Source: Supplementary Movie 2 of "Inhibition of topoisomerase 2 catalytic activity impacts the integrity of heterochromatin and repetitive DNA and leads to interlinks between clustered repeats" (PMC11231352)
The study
The authors treat cultured mouse and human cells with ICRF-193, a drug that blocks the ATPase activity of the DNA-untangling enzyme topoisomerase 2 (Top2), and ask how this affects the enzyme, heterochromatin and repetitive DNA.

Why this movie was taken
It is a FRAP (fluorescence recovery after photobleaching) test of Top2α movement in the nucleus. A live mouse NIH3T3 cell overexpressing wild-type Top2α-YFP (shown green) was treated with ICRF-193 for 4 h, then imaged by confocal microscopy at 37 °C. Green reports Top2α-YFP only; there is no DNA marker. Single panel. Methods: 500 ms interval, 100 scans, 3 of them before bleaching; the bleached area is not marked. The printed clock runs 00:00:00 to 13:36:40, which does not fit hours; it equals 49,000 units, so it probably counts milliseconds as seconds (about 49 s in all). Scale bar 10 µm. Companion movies show an untreated (DMSO) cell and one pre-treated with a sumoylation inhibitor.

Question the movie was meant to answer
In an ICRF-193-treated cell, how does Top2α-YFP fluorescence in the bleached area behave over time, compared with the rest of the nucleus?

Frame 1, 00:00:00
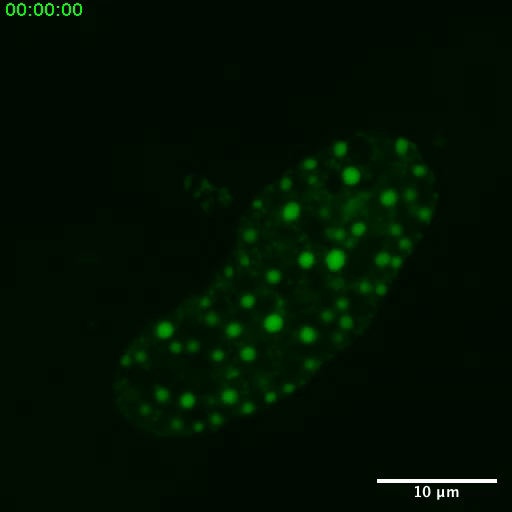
Topoisomerase 2α untangles DNA in this mouse fibroblast nucleus. Known biochemistry describes the enzyme as a two-subunit clamp: it cuts one duplex, passes a second through the gap and reseals the cut, with ATP binding closing the clamp and ATP hydrolysis helping it reopen. Without drug, the sister enzyme Top2β exchanges in interphase nucleoplasm with a half-time of about 2 s (PMC7508362), and Top2α turns over within seconds on mitotic chromosomes (PMC6429393); enzyme in dense interphase foci could be slower. ICRF-193 blocks the ATPase step and can hold the clamp closed around DNA without the lasting breaks that poisons such as etoposide stabilise.

After 4 h in the drug, Top2α-YFP is strongly concentrated in dozens of rounded foci, the largest between 1 and 2 µm across, while the nucleoplasm between them is dim. The foci are probably chromocenters, the clustered satellite-repeat heterochromatin of mouse cells, but without a DNA marker this is inferred, and overexpression could contribute to the accumulation. The drug is not needed to form such foci: the companion untreated cell has them too, with more enzyme between them, though one cell each cannot show that the drug shifted the balance.

This is a pre-bleach scan, so the foci give the starting distribution. Bleaching will destroy YFP fluorescence locally without removing the enzyme. Refilling would require unbleached Top2α to arrive and exchange with bleached molecules; a lasting dark patch would mean that the bound enzyme is held in place. A still image cannot distinguish trapped enzyme from rapidly exchanging enzyme.

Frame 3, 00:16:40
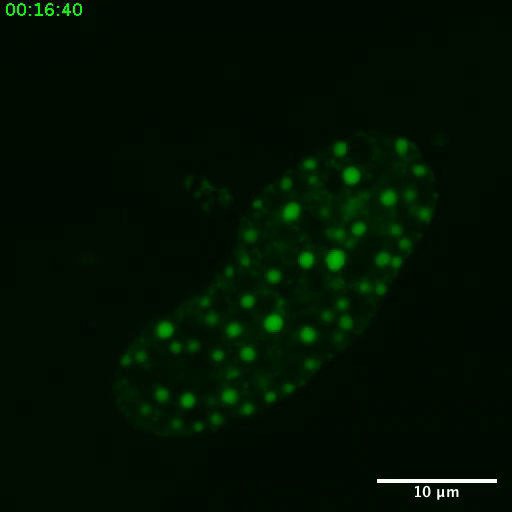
Top2α-YFP holds a steady distribution across the three pre-bleach scans, about 1 s if the clock counts milliseconds as seconds. Every focus keeps its place, size and relative brightness, and no part of the nucleus has darkened, so the bleach has not yet been delivered.

A steady pattern means that enzyme arriving at each focus balances enzyme leaving it, and that balance could be fast or close to zero. Clamps locked on DNA would look like this, but so would molecules swapping every second. The still foci fit large chromatin domains, which in other interphase nuclei barely move over a second, so they report on the scaffold that holds the enzyme and say nothing about how long each molecule stays. Scanning alone causes no obvious fading here, which makes these scans a usable baseline: a sudden local loss in the next scans could be put down to the bleach pulse.

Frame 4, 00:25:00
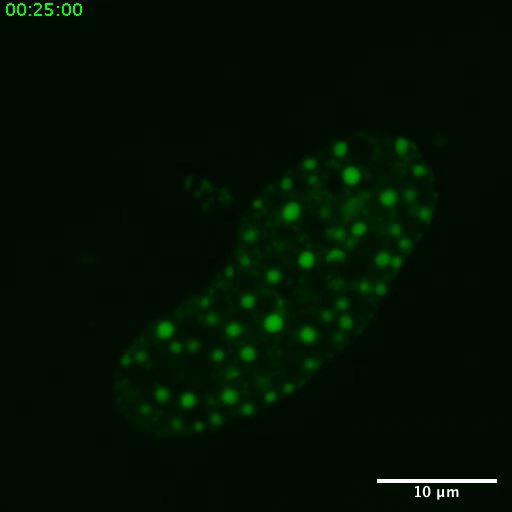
The bleach pulse has now destroyed YFP in most of one large Top2α focus near the middle of the nucleus, probably a chromocenter. Only a crescent along one edge still fluoresces, itself down to about three quarters of its earlier level, while the lower part has fallen to about a tenth, roughly nucleoplasmic level. The abrupt loss is confined to this focus and perhaps the nucleoplasm just beside it, so it reflects bleaching rather than enzyme leaving the DNA; the bleached Top2α is presumably still there, unseen.

The partial bleach sets up two tests. If Top2α moves within the focus, the crescent should dim as the dark part brightens; if it exchanges with the nucleoplasm, the whole focus should refill. The crescent's distinct border shows that enzyme did not mix across the domain during the roughly half-second step, but this does not yet point to drug-closed clamps: a partly bleached focus in the companion untreated cell also shows a bright side in its first post-bleach scan. What matters is how long the border lasts. The neighbouring foci have not dimmed, so they show no sign of rapidly supplying enzyme, but one scan is too early to judge slower exchange.

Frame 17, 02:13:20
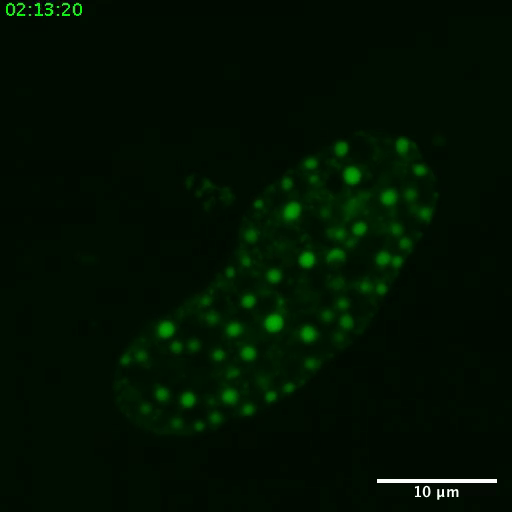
Top2α inside the bleached focus is exchanging slowly: about 6.5 s after the first post-bleach scan, if the clock counts milliseconds as seconds, the darkened part has risen from about 11% to 18% of its pre-bleach signal, less than a tenth of what was lost. The gain is similar, relative to starting brightness, across the darkened part rather than confined to the border, which suggests a small mobile pool arriving from outside the plane or focus more than creep from the crescent. Enzyme spared above or below the focal plane could also supply it.

The crescent has not visibly dimmed and its border is about as sharp as before, so its enzyme is not spreading freely through the domain. Free diffusion would even out a focus of this size in well under a second, so most molecules are probably bound, as expected if ICRF-193 holds their clamps shut around DNA. In the companion untreated cell, a partly bleached focus has regained about a quarter of its lost signal by this time and its two sides are already evening out. The other foci have faded by only about 2%, so scanning is not masking recovery.

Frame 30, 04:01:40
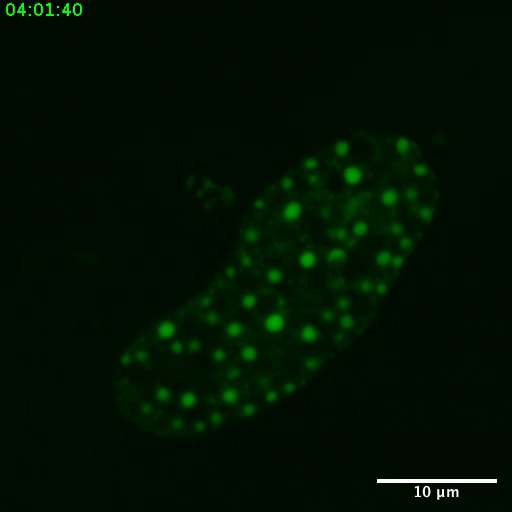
Top2α remains largely held in place within the bleached focus about 13 s after the first post-bleach scan, taking the clock as milliseconds, but a small pool is still arriving. The darkened part has gone from about 18% to 21% of its pre-bleach signal, a rate less than half that of the first 6.5 s, so the readily exchanging enzyme is being used up. The crescent keeps its shape, orientation and brightness.

The persistent crescent shows more than slow supply from outside: most enzyme molecules within the same domain are not trading places with their bleached neighbours, because the border between bright and dark has not widened. A liquid-like focus with freely moving enzyme would have mixed by now; in the companion untreated cell the two sides of a bleached focus are almost even at this time. Top2α here is therefore probably bound to chromatin that itself hardly rearranges. Closed clamps encircling DNA could do this, though tethering through other chromatin proteins is also possible. The unbleached foci have faded by only about 3%, as slow bleaching by scanning would produce, and show no selective draining to refill this one.

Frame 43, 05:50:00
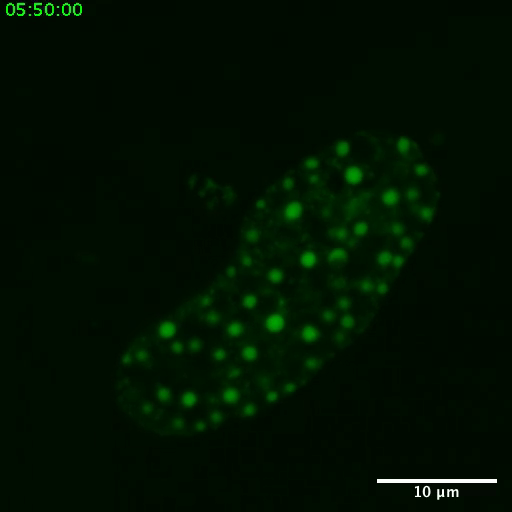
Top2α is still mostly held in place about 19.5 s after the first post-bleach scan, taking the clock as milliseconds. The focus keeps its bright crescent, while the bleached part gains slowly, from about 21% to 22 or 23% of its pre-bleach signal over the last 6.5 s. In all, about an eighth of the lost signal has returned. In the companion untreated cell, a bleached focus has by now regained about half of its lost signal. Most enzyme in the present focus therefore probably stays for much longer than 20 s, with a small fraction exchanging over roughly ten seconds or more.

One alternative is that molecules release but are recaptured nearby before they can spread, which would also preserve the crescent; this movie cannot separate that from clamps that never open. The crescent has not rotated, and the other foci keep their relative positions with only slow fading, so the chromatin scaffold is steady too and shows no sign of drug-bound domains fusing or dispersing.

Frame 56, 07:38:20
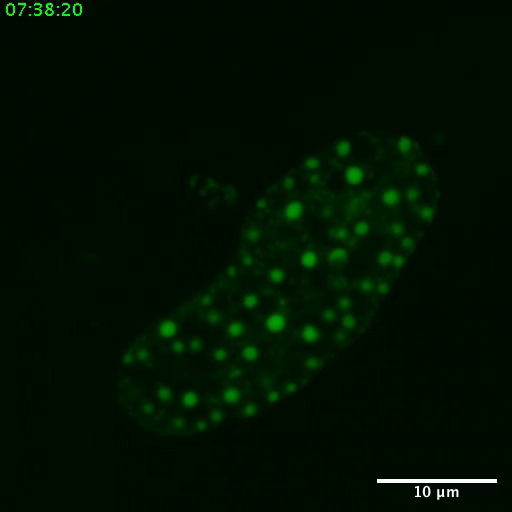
Top2α in the bleached focus continues to exchange only at a trickle, now about 26 s after the first post-bleach scan, taking the clock as milliseconds. The crescent keeps its bright side, and the bleached part has edged up from about 22 or 23% to 24% of its pre-bleach signal. The small mobile pool is thus still adding, too slowly to notice from one scan to the next, beside a held majority that is turning over far more slowly.

The dim nucleoplasm offers one alternative: scarce free enzyme could slow refilling from outside, and the companion untreated cell, whose foci recover faster, does have more enzyme between its foci. That would not explain why the crescent's own enzyme fails to spread into the bleached part, since the two share one domain and the border is as narrow as at the start. Retention inside the focus is thus the better explanation, probably by drug-closed clamps on DNA. The unbleached foci remain bright and in place apart from slow fading, so the nucleus as a whole is not redistributing Top2α.

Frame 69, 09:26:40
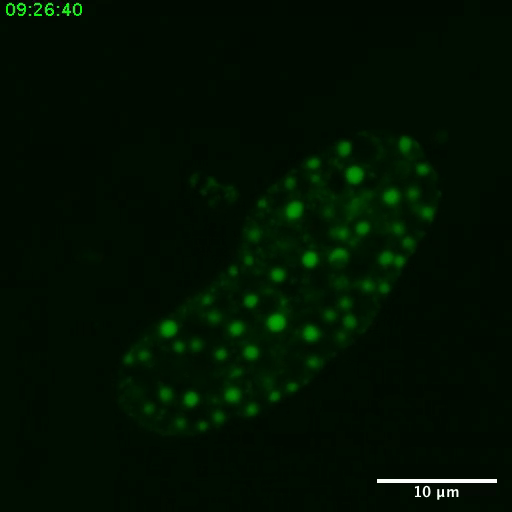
Top2α is still mostly held within the bleached focus, now about 32.5 s after the first post-bleach scan, taking the clock as milliseconds. The crescent keeps its edge and brightness, and the bleached part has risen by about two further points, to roughly 25% of its pre-bleach signal. About a sixth of the lost signal has returned. Simple one-step exchange of all molecules would then imply a half-time of about two minutes, but the recovery has been slowing throughout, which fits better with a small mobile pool and a majority that barely exchanges.

The gain has come in roughly even proportion across the bleached part, near the crescent and far from it. That argues against enzyme diffusing out of the crescent and for molecules arriving from elsewhere, although enzyme spared above or below the focal plane could contribute. The other foci have faded by about 5% and keep their arrangement, as expected if ICRF-193-closed clamps stay on a stable chromatin scaffold. The companion untreated cell, where about 60% of the lost signal has returned by this time, supports a role for the drug, one cell against one.

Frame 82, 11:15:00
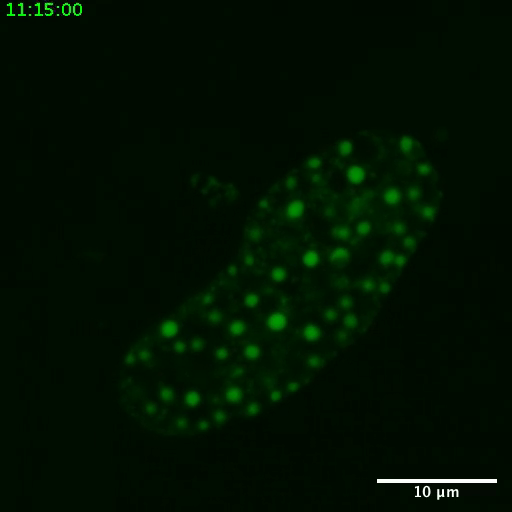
Top2α is still mostly held in place within the bleached focus, now about 39 s after the first post-bleach scan, taking the clock as milliseconds. The bright crescent keeps its shape, and the bleached part has crept up by only about one point, to some 27% of its pre-bleach signal, so the small exchanging pool is close to its limit.

The surviving border sets a rough limit on movement by the held enzyme. Its blur has grown by no more than a few hundredths of a micrometre, so this enzyme is spreading at no more than a few ten-thousandths of a µm² per second, well over a thousandfold slower than a free nuclear protein and in the range of chromatin's own jiggling. It behaves as part of a nearly fixed assembly; whether that is DNA or a protein-linked scaffold is not shown, since the DNA is unlabelled. Purified Top2 makes 1 to 2 strand passages per second (PMC10592930), so uninhibited clamps would have had dozens of chances to reopen; probably most here have not. The foci shift together slightly, as nuclear drift would produce, keep their spacing and have faded by about 6%.

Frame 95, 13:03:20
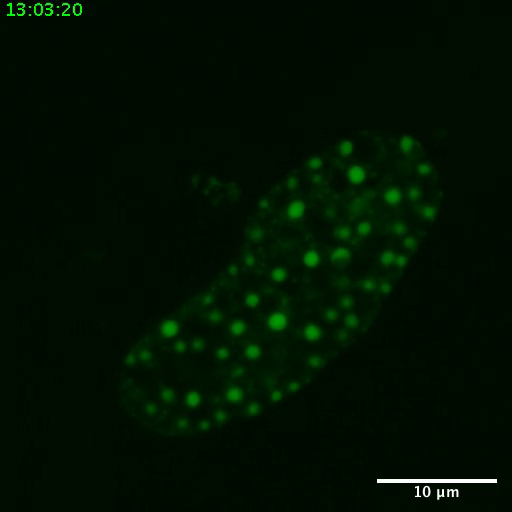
Top2α remains held in the bleached focus about 45.5 s after the first post-bleach scan, taking the clock as milliseconds. Recovery has now levelled off: the bleached part stays at about 27% of its pre-bleach signal once slow fading is allowed for, and the bright crescent is unchanged. The other foci keep their spacing, with only a very slight shared drift and a total fading of about 8%. Over almost the whole recording, then, a little under a fifth of the lost signal has returned, and most of the bleached enzyme has not been replaced, either from the nucleoplasm or from the unbleached part of its own focus.

Closed clamps may not be the only restraint. ICRF-193 is known to promote SUMO modification of Top2 (PMC9019546), and SUMO could help tether trapped enzyme to neighbouring proteins. The companion cell pre-treated with the sumoylation inhibitor gives no support for this: its bleached focus regains only about a tenth or less of its lost signal over the same time. Sumoylation therefore does not seem to be required for the retention, although that is a single cell whose whole focus was bleached. A protein-linked assembly formed in another way would look equally still.

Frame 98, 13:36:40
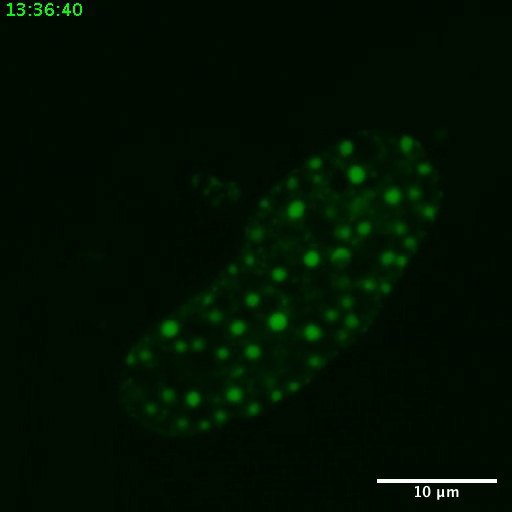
Top2α remains held in place at the end of the recording, about 47.5 s after the first post-bleach scan, taking the clock as milliseconds. Nothing changes beyond flicker in the last 2 s: the bleached focus keeps its bright crescent over a dim lower part, and the other foci stay bright and in place.

In this drug-treated nucleus, then, the bleached area has climbed from about 11% to 27% of its pre-bleach signal, with about half of that gain in the first 10 s and a plateau near the end. A little under a fifth of the lost signal has returned, as a small mobile pool would give, while unbleached foci only fade slowly, by about 8%.

The enzyme's failure to mix within its own focus favours long-lived retention, probably by ICRF-193-closed clamps. The companion untreated cell supports a role for the drug, since its bleached focus evens out within about 13 s and regains roughly 70% of the lost signal; the sumoylation-inhibitor cell stays as immobile as this one, which gives no sign that SUMO-dependent tethering is needed. These are single cells, and they cannot separate closed clamps from other tight binding. Nor does this movie give a clean test of the dim nucleoplasmic Top2α, which may still be mobile.

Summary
Topoisomerase 2α passes one DNA duplex through another, using ATP to close and reopen its clamp. ICRF-193 blocks that cycle and is known to hold the clamp shut around DNA. In this fibroblast nucleus, after 4 h in drug, Top2α-YFP is concentrated in dozens of rounded foci, probably chromocenters, and scarce between them; the companion untreated cell has foci too, so the drug is not needed to form them. The pattern is steady before bleaching (clock 00:00:00 to 00:16:40, about 1 s if the clock counts milliseconds as seconds).

By 00:25:00 the pulse has bleached most of one large focus, leaving a fluorescent crescent. The bleached part stands at about 11% of its pre-bleach signal, rises to about 18% by 02:13:20 (6.5 s later), then ever more slowly to about 27% by 11:15:00 (39 s), where it levels off until 13:36:40 (47.5 s). The crescent persists, with no measurable widening of its border. The other foci keep their arrangement and fade slowly, by about 8%. A small pool therefore exchanges over roughly ten seconds, while most Top2α in this focus is retained, neither refilling from the nucleoplasm nor mixing internally. Closed clamps probably explain this.

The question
Top2α-YFP fluorescence in the bleached area recovers a little under a fifth of what was lost, after allowing for fading, and stays far below its starting level for about 47.5 s, while the rest of the nucleus fades slowly without redistributing. The movie answers this clearly for one focus in one cell; enzyme spared above or below the focal plane may contribute to the gain. Frame 00:00:00 shows the intact focus, 00:25:00 the bleach, and 02:13:20, 05:50:00, 11:15:00 and 13:36:40 the slow gain beside the persistent crescent. The movie alone cannot show that ICRF-193 causes the retention. The untreated companion cell supports it: a partly bleached focus there regains about half of its lost signal in 20 s and roughly 70% by the end. The sumoylation-inhibitor cell regains about a tenth or less, so sumoylation does not seem to be required. Each comparison is one cell.

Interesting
First, the bleached and unbleached parts of one focus do not mix, whereas in the untreated cell the two sides of a bleached focus are almost even within about 13 s. This argues against a liquid-like condensate under the drug. I am fairly confident of the immobility, less of its cause. Repeating half-focus bleaching over many cells, and with a clamp-closure mutant, would test it.

Second, foci differ widely in size and brightness. Satellite content could set how much enzyme each holds, but focal depth could also explain this; confidence is low. Three-dimensional imaging with labelled major satellite DNA, normalising Top2α to DNA, would separate these.

Third, a faint, diffuse Top2α patch persists among the foci toward the broader end of the nucleus. It could be nucleolar enzyme, less condensed chromatin or out-of-focus foci; confidence is low. A nucleolar marker with optical sections would identify it, and bleaching it would show whether Top2α outside the foci is also immobile or still exchanges.

